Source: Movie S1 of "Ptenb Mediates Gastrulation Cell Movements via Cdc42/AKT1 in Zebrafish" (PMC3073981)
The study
The authors inject zebrafish embryos at the one-cell stage with antisense morpholinos against ptenb, whose product counteracts PI3 kinase, or with a standard control morpholino, and examine cell movements during gastrulation.

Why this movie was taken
It is the control recording, to be compared with a matching film of a ptenb morphant. The embryo received 10 ng standard control morpholino. It was dechorionated, mounted in low-melting agarose and filmed from 75% epiboly at the lateral side, at the leading edge of the hypoblast. Single-panel transmitted-light DIC, 40x water immersion, no fluorescent marker. Animal pole is up, dorsal is to the left. Frames are stated to be 30 s apart for 1 h; the file has 101 frames, which at that interval would be about 50 min, so exact duration is unsure. No clock or scale bar is visible in the supplied frames.

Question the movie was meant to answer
How do lateral hypoblast cells in a control embryo move, and what protrusions do they make, in which directions and for how long?

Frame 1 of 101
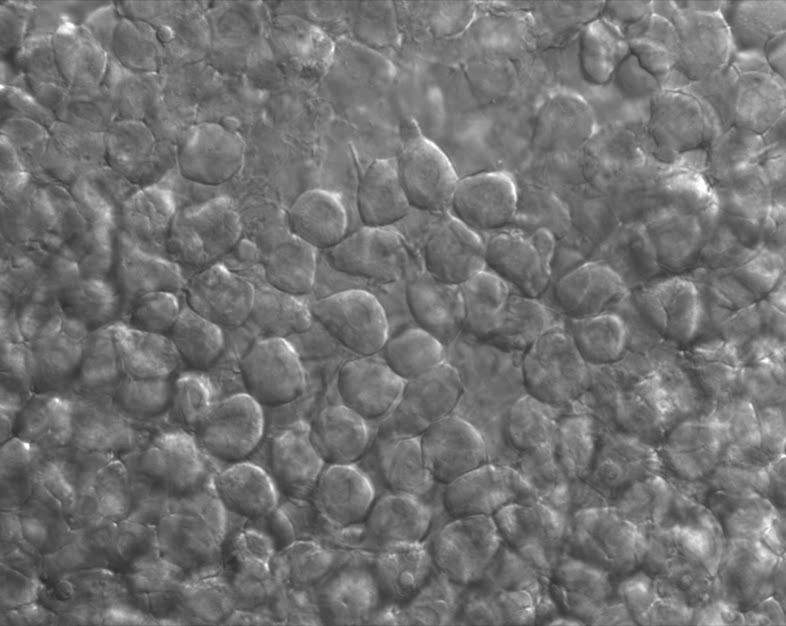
The cells in view are lateral hypoblast, mesendoderm that has turned inward at the blastoderm margin and now lies between the epiblast and the yolk cell. In other zebrafish work, these cells first migrate toward the animal pole and then converge dorsally, gripping neighbours and matrix with actin-based protrusions and blebs. PI3 kinase makes PIP3 at the membrane, which promotes Rac activity and actin assembly, and Pten converts PIP3 back to PI(4,5)P2, limiting where and how long that signal lasts. The control morpholino should leave Ptenb intact, so this embryo sets the baseline for protrusion direction and lifetime and for cell paths.

At 75% epiboly the hypoblast here is a loose population rather than a sealed epithelium: many cells are rounded, touching over short contacts with gaps between them. At the front, two adjacent cells already point toward the animal pole, one with a blunt, knob-like protrusion and the other with a thin, filopodium-like process, both reaching into a space with few sharply focused cells. Most cells behind them have smoother outlines, probably because they are between protrusions or pressed against neighbours. The blurred, crowded cells toward the vegetal and ventral sides probably include other layers. One frame gives shape polarity but cannot show movement.

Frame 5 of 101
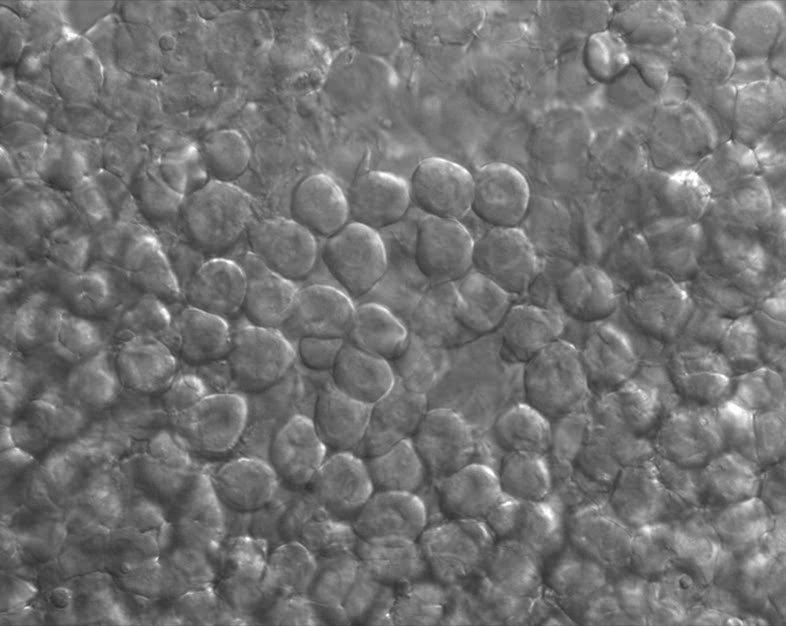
Two leading cells lose their extensions toward the animal pole and round up instead of advancing, so protrusion here is cyclical and not yet matched by forward travel. Over about 2 min at the stated interval, the blunt knob shortens and is absorbed into its cell body. The neighbour's thin process swings dorsally and then disappears from view, and by the end a short, fine process again points animalward, either a new extension or the old one back in focus. Actin disassembly and cortical tension probably drive the retraction; PIP3 breakdown by Ptenb could contribute, but DIC cannot show that.

The dorsal-most front cell meanwhile moves animalward by about a fifth of a diameter and completes a row of four rounded cells, while the two ventral ones shift about as far ventrally. The knob-bearing cell also settles slightly vegetally, but the packed cells beyond the front, probably epiblast in epiboly, slide vegetally by a similar amount, so that slip need not be its own retreat.

Behind them, several cells become smoother, and some shift dorsally and slightly animalward, one by more than half a cell diameter. Cells therefore move partly independently within this loose population, and the dorsal shifts fit early convergence but are too brief to establish it.

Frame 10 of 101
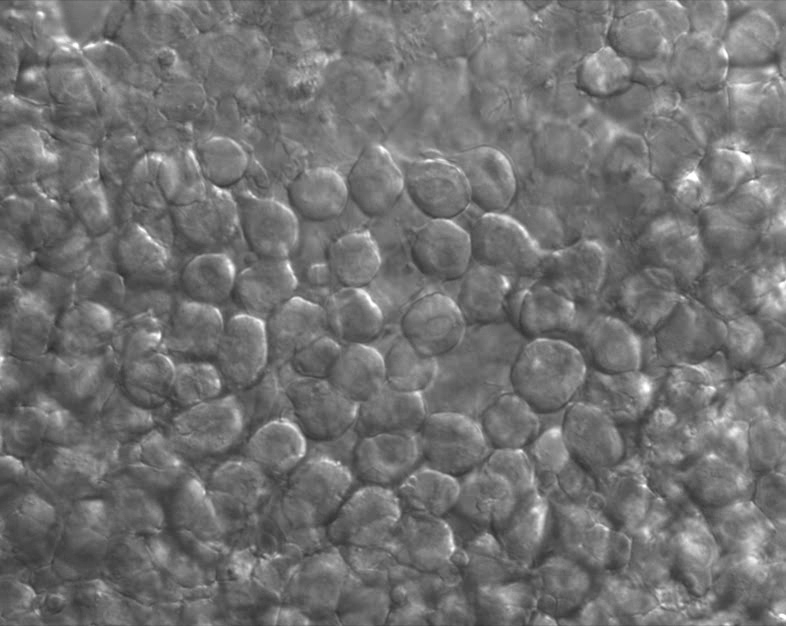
The hypoblast front turns protrusion into some forward movement. The second cell in the front row keeps its fine animalward process through most of these roughly 2.5 min (at the stated interval), then its body elongates and tapers toward the same side, shifting by about a quarter of a cell diameter. The third cell briefly tapers dorsally to touch it and rounds again within about 1-1.5 min, with little travel. The ventral-most cell protrudes late, spreading a broad, thin extension dorsally over the animal side of its neighbour while its body moves dorsally and animalward. Only the dorsal-most cell stays rounded, so protrusion is widespread but asynchronous. Packed cells beyond the front, probably epiblast in epiboly, meanwhile slide vegetally by about a fifth of a diameter, so the front gains more ground relative to them than its own shift suggests.

Just behind, one dorsal cell loses its round outline and shifts dorsally and animalward, while a ventral one tapers toward a neighbour, perhaps a retained adhesion under tension. Actin assembly and contact with neighbours probably provide the traction, although DIC reveals neither PIP3 nor Ptenb activity. Net shifts lean dorsal but remain below one cell diameter, so convergence is suggested rather than shown. Several apparently new round cells have probably entered focus.

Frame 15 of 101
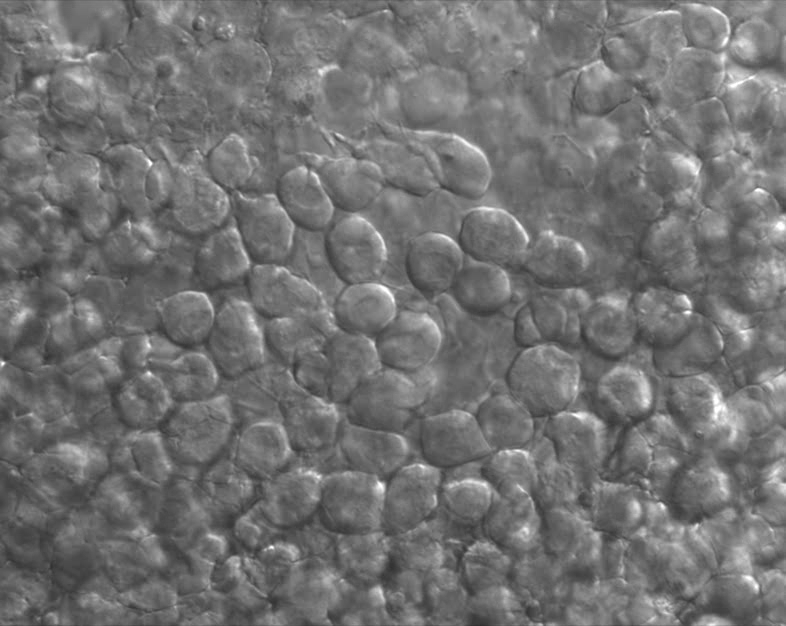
The front row now moves mainly dorsally, as a loosely linked group. Over about 2.5 min at the stated interval, its dorsal-most cell shifts least and the two ventral cells by roughly half a cell diameter, so the row packs together. The large round cell farther back barely moves, so this is not simple embryo drift, and the case for early convergence grows, though the interval is short.

The ventral-most cell keeps its dorsal extension and elongates behind it, while its flattened neighbour also stretches dorsally and fine processes reach dorsally and slightly animalward over the row. These protrusions now align with travel, perhaps because actin-driven extensions grip adjacent cells or matrix and cortical contraction brings up the rear. Persistent local PI3 kinase signalling, confined by Ptenb, could support this, but DIC cannot test it.

Behind them, movement is mixed: one round cell shifts dorsally but vegetally against its neighbours, widening the gap on its ventral side. The population is therefore rearranging, not advancing as a sheet.

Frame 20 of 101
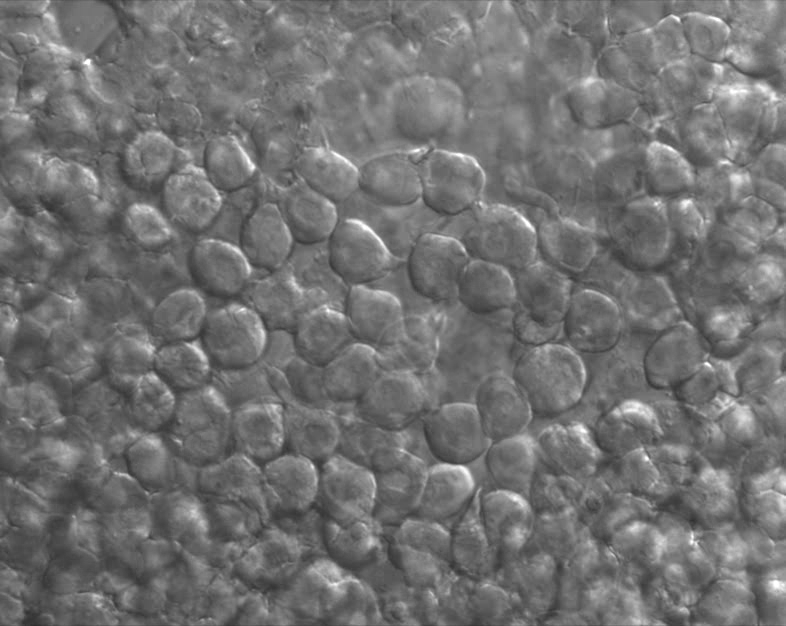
The front row stops stretching and rounds up, so its dorsal polarity is a transient phase. Over about 2.5 min at the stated interval, the ventral-most cell draws its dorsal extension back into a compact body, ending the extension after roughly 4 min. A fine strand meanwhile spans the gap from the row to a dorsal cell, then disappears. It could be a gripping filopodium or a retraction fibre. One row cell gains about half a diameter dorsally while the others shift less, and short processes now point animalward from it. Actin disassembly and cortical tension probably drive the rounding.

Protrusion is not confined to the leading side. Behind the row, a cell sends a process nearly a cell diameter long vegetally and ventrally across the open space, then shortens it within about 1 min and gains nothing that way. It may be a failed exploratory extension or a trailing fibre. Farther ventrally, a front cell raises animalward spikes and then one long, slender process.

Another cell behind the row tapers ventrally into a point contacting its neighbour, with little net movement, perhaps an adhesion under load. The large round cell stays nearly still, and spaces around it widen. Convergence remains uneven, so the dorsal group movement noted earlier was a brief burst.

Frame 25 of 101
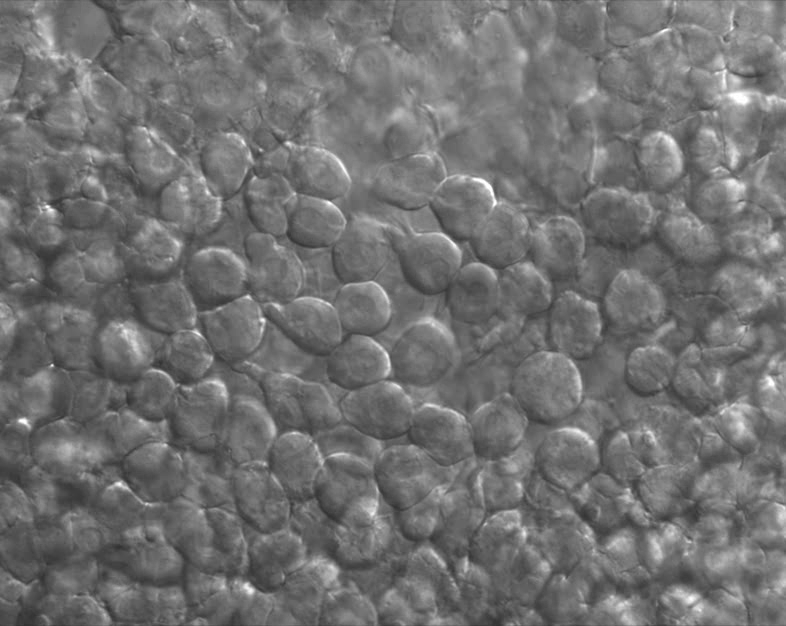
The hypoblast keeps its dorsal bias, but in different cells: the earlier dorsal burst at the front has reversed while cells farther ventrally take it up. Over about 2.5 min at the stated interval, two middle front-row cells slip ventrally and vegetally, opening a gap from their dorsal neighbour. Packed cells beyond the front, probably epiblast, slide vegetally by a similar amount without moving ventrally, so only the ventral part of that slip is clearly the cells' own. Two ventral cells move dorsally by roughly half a diameter, one rounding up from a tapered shape, the other after holding out a slender dorsal-animal process for about 1.5 min. This supports convergence by intermittent, asynchronous steps.

Behind the front row, two cells put out blunt dorsal-animal extensions in the last minute or so. One reaches a neighbour with almost no body displacement; the other tapers behind its extension and advances about a quarter of a diameter. Extension therefore seems to precede travel, probably until adhesion lets contraction pull the body. Whether these are actin-rich protrusions or pressure-driven blebs cannot be settled by DIC. A round cell sharpening in a central space probably arrived from another depth.

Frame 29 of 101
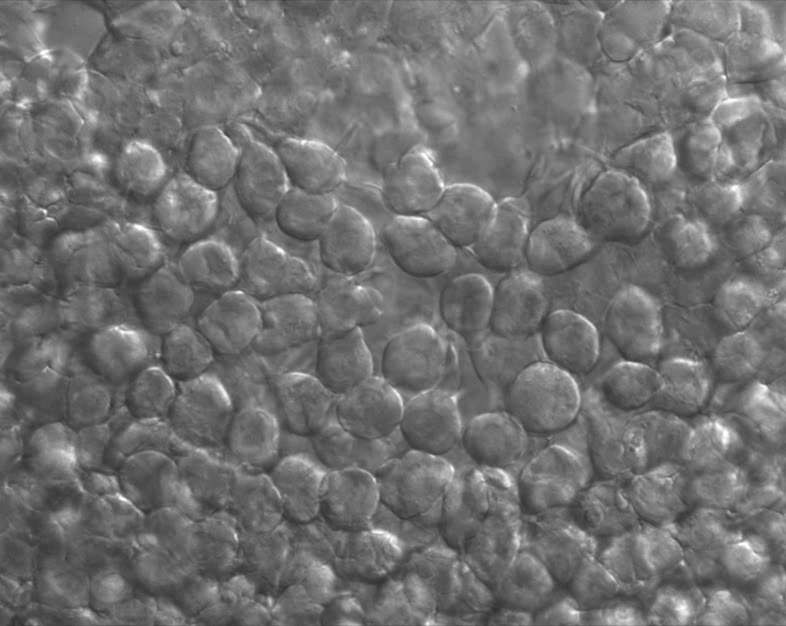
The hypoblast turns some of its recent extensions into dorsal movement while new protrusions form at the front. Over about 2 min at the stated interval, one cell behind the front row absorbs its blunt extension into an elongated body and gains about a quarter of a diameter dorsally and animalward; the other also slides dorsally against its neighbour. This supports extension preceding travel, probably through adhesion followed by contraction.

At the dorsal front, a cell elongates animalward and wedges between its neighbours, which resembles intercalation. Farther ventrally, two front cells polarize dorsally: one tapers, and beside the other a fan of fine processes appears, probably actin-rich but with little body movement yet. A middle front cell instead raises a short animalward knob.

Behind the ventral front, a pair of cells and the large round cell all shift slightly vegetally, about as far as the packed layer beyond the front, so this is probably shared tissue movement; the dorsal-animal steps above run against it and are cell-specific. One cell of the pair draws out a process toward the vegetal and ventral side, nearly a cell diameter long, reaching into the space behind the front. It may be a rear-facing protrusion or an attachment stretched as the cells part.

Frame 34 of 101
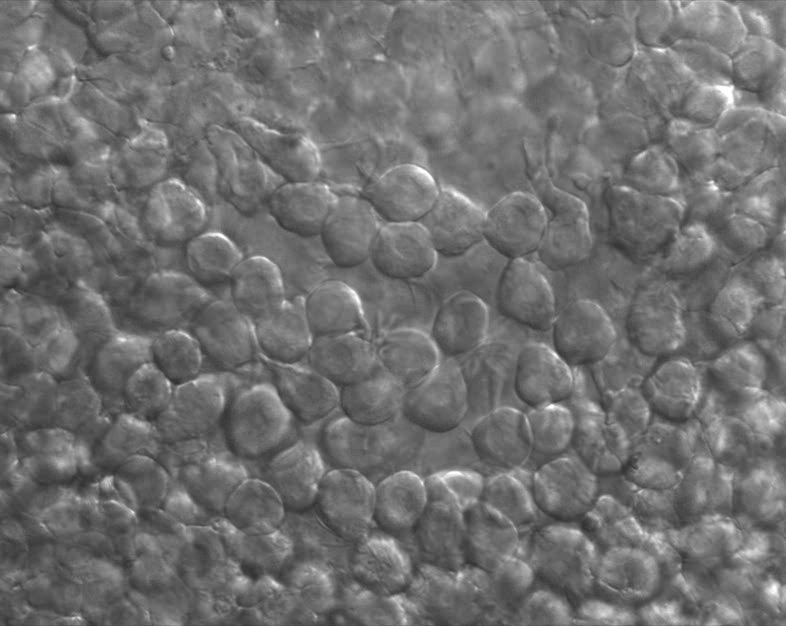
The large round cell behind the front divides: about midway through these roughly 2.5 min (at the stated interval), it is replaced within one frame by two smaller cells along the animal-vegetal axis, with small bulges at their shared border, and both then round up and persist. Blebbing during cleavage would explain the bulges and makes a mere change of focus unlikely. Mitotic rounding, with weakened adhesion and suppressed protrusion, would explain the cell's earlier stillness, so it is a weak reference for tissue drift.

The neighbouring cell keeps its long vegetal-ventral process for about another minute, then loses it as the round cell cleaves; its body does not follow.

Elsewhere migration continues. At the ventral front, the earlier fan of fine processes gives way to a long, forked protrusion, and a cell stretches animalward into it, probably as actin-based extension and adhesion draw the body along. Two dorsal front cells also elongate, tapering dorsally and animalward. Between these groups, the middle cells gain about a quarter of a diameter dorsally and close the gap from their dorsal neighbour, with fine processes spanning the remaining space above. This supports stepwise convergence with renewed contact, while animalward protrusion persists.

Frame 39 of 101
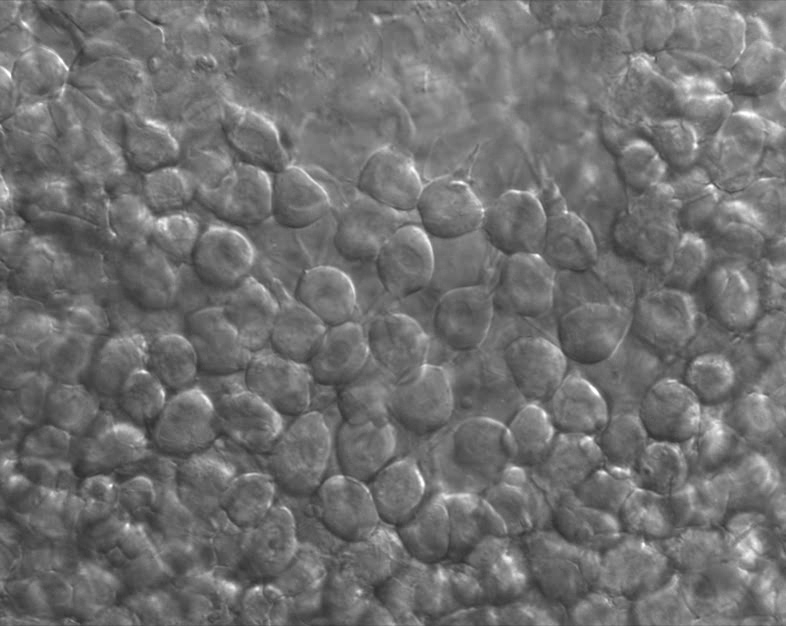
Protrusion turns over quickly at the hypoblast front, and its coupling to travel varies from cell to cell. Over about 2.5 min at the stated interval, a middle front cell sends a tapered process animalward, then largely rounds up within about a minute as it fades; its body gains roughly a quarter of a diameter dorsally and animalward. Its ventral neighbour raises fine processes late. The long forked protrusion farther ventrally persists longer but shortens while its cell rounds without net advance, so the earlier stretching was not converted into travel. Actin turnover and failed adhesion could explain this.

A dorsal front cell shifts dorsally by about half a diameter, and two cells deeper in the ventral group move about a third, supporting intermittent convergence. Nearby, blunt, bleb-like knobs precede a smooth cell tapering into a gap, although focus may contribute. A larger neighbour spreads a broad, thin extension animalward. One ventral cell becomes smaller and granular, possibly dying or seen at another depth.

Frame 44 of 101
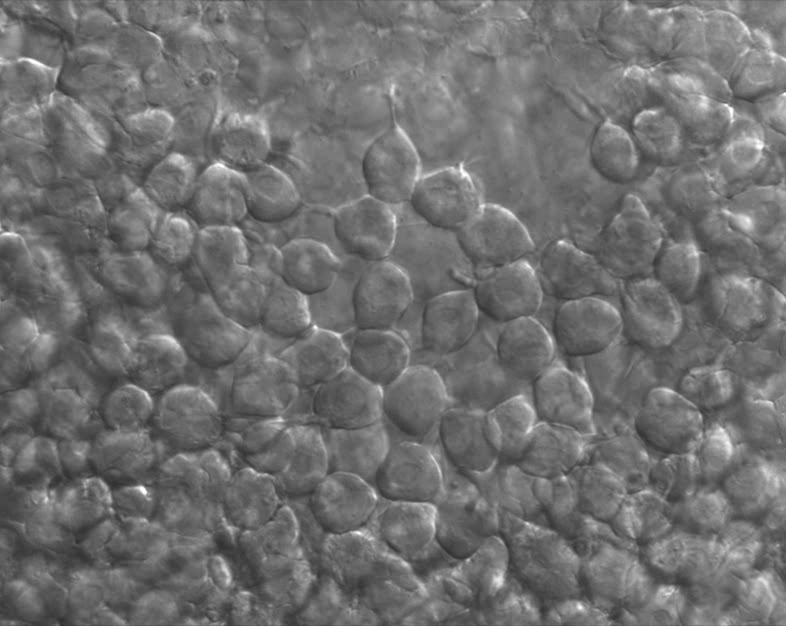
The front hypoblast now makes its longest-lasting animalward protrusion in recent minutes, and it accompanies modest travel. A middle front cell's long, blunt-tipped extension appears within one frame, though a faint line ahead of the cell suggests part of it was already there out of focus. The extension persists for at least 2 min, thinning to a stalk while the body becomes teardrop-shaped and gains about a quarter of a diameter animalward. Its tip is probably anchored and pulling, with actin assembly and contractility providing the force.

Its ventral neighbours differ: one replaces a fine process with short spikes, while the cell bearing the forked protrusion loses it and slips vegetally by about half a diameter. Farther ventrally, a cell moves dorsally by roughly that distance and then shows a long dorsal-animal process, so protrusion need not visibly precede travel.

A dorsal front cell moves dorsally by about half a diameter, opening a gap spanned by a fine strand, either a filopodium or a retraction fibre. Convergence therefore remains asynchronous, with contacts partly retained.

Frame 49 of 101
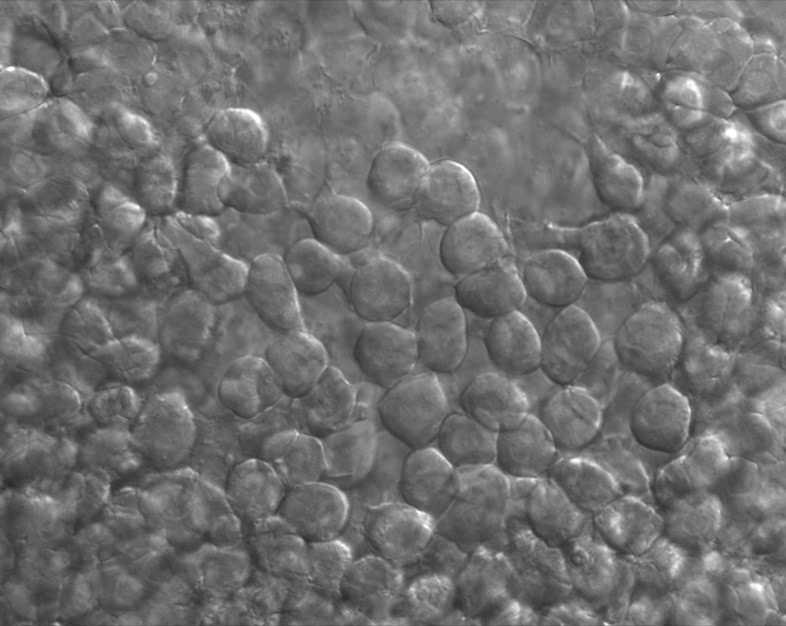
The hypoblast pairs a retraction at its front with new dorsal protrusions on both sides. Over about 2.5 min at the stated interval, the middle front cell's long stalk shortens to a terminal knob, then disappears within about 1.5 min. The extension therefore lasted roughly 3.5 min or more, and its body rounds and slips slightly back, so the tip's anchorage probably failed or was released.

Farther ventrally, a broad, pointed cell redirects: within about a minute it sends a long process dorsally, which thins as the body rounds up behind it and gains only about a quarter of a diameter. Its animal-side neighbour slips vegetally by about half a diameter while still tapered animalward, suggesting a tether under load rather than a pulling protrusion.

On the dorsal side, another cell stretches into a narrow dorsal-animal wedge among its neighbours, resembling intercalation. Several front cells shift dorsally by about a third of a diameter; one nearly closes the gap previously spanned by the fine strand, consistent with traction through that contact. Convergence continues in uneven steps.

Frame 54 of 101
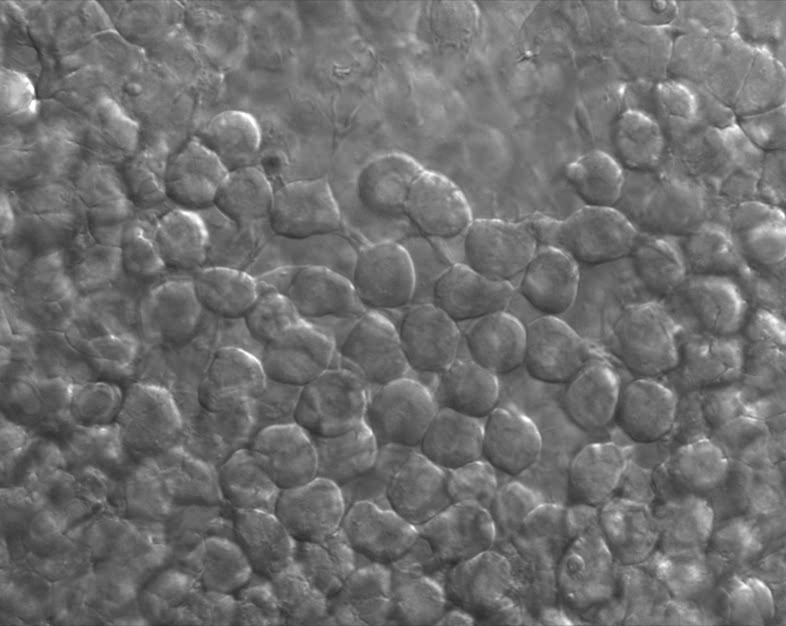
The hypoblast now turns a long-lived dorsal protrusion into contact and travel. The ventral cell that redirected keeps its dorsal process through these roughly 2.5 min (at the stated interval), which shortens and thickens as the body gains about a third of a diameter dorsally and animalward. The nearest front-row cell shifts ventrally by about half a diameter, and the two meet; the process may be pulling on its neighbour, so contact formation can work briefly against dorsal travel.

At the dorsal front, a round cell moves dorsally by over half a diameter and becomes angular, joining dorsal neighbours while a strand still links it to a cell behind. Its corners suggest adhesions under tension. Behind it, another cell stretches dorsally within the last minute.

On the ventral side, the cell that had tapered animalward rounds up within about one frame, keeps a fine process for another minute or so, and ends with a bleb-like knob on its dorsal side, so one cell uses different protrusion types within minutes. The middle front cell that had borne the long stalk stays rounded, partly overlapped by its neighbour. Farther ventrally, two cells converge from opposite sides while another moves dorsally, trailing fine strands. Local rearrangements thus accompany uneven convergence.

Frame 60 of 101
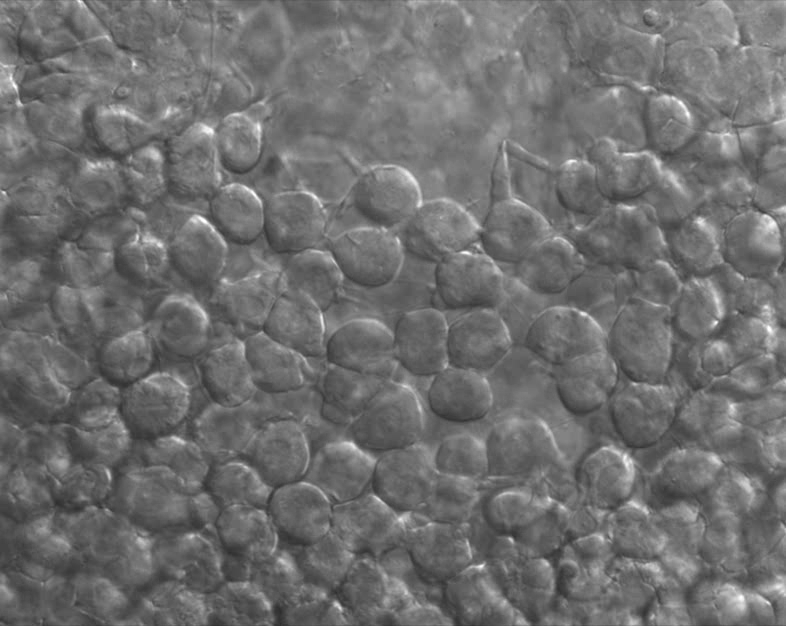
The hypoblast front shifts from dorsal pulling to renewed animalward probing, and convergence slows over these roughly 3 min (at the stated interval). The ventral process reported earlier as driving contact disappears and its cell slips ventrally by about a third of a diameter, so that gain was not held. The front cell it had reached first shows fine processes, then within the last minute a long animalward extension. A fine strand bends from its tip toward a ventral cell that has shifted dorsally; either cell could have made it, probably through actin-based extension and adhesion.

A middle cell moves dorsally and animalward by nearly half a diameter toward the dorsal neighbour linked to it by a strand, consistent with tension through that contact. Another front cell slips vegetally. At the dorsal front, a cell briefly draws out a vegetal-ventral tail, then rounds within about 2 min with little displacement, perhaps as an adhesion releases. Its animalward neighbour ends with fine animalward processes. Farther back, a ventral pair packs together while the gap dorsal to it widens.

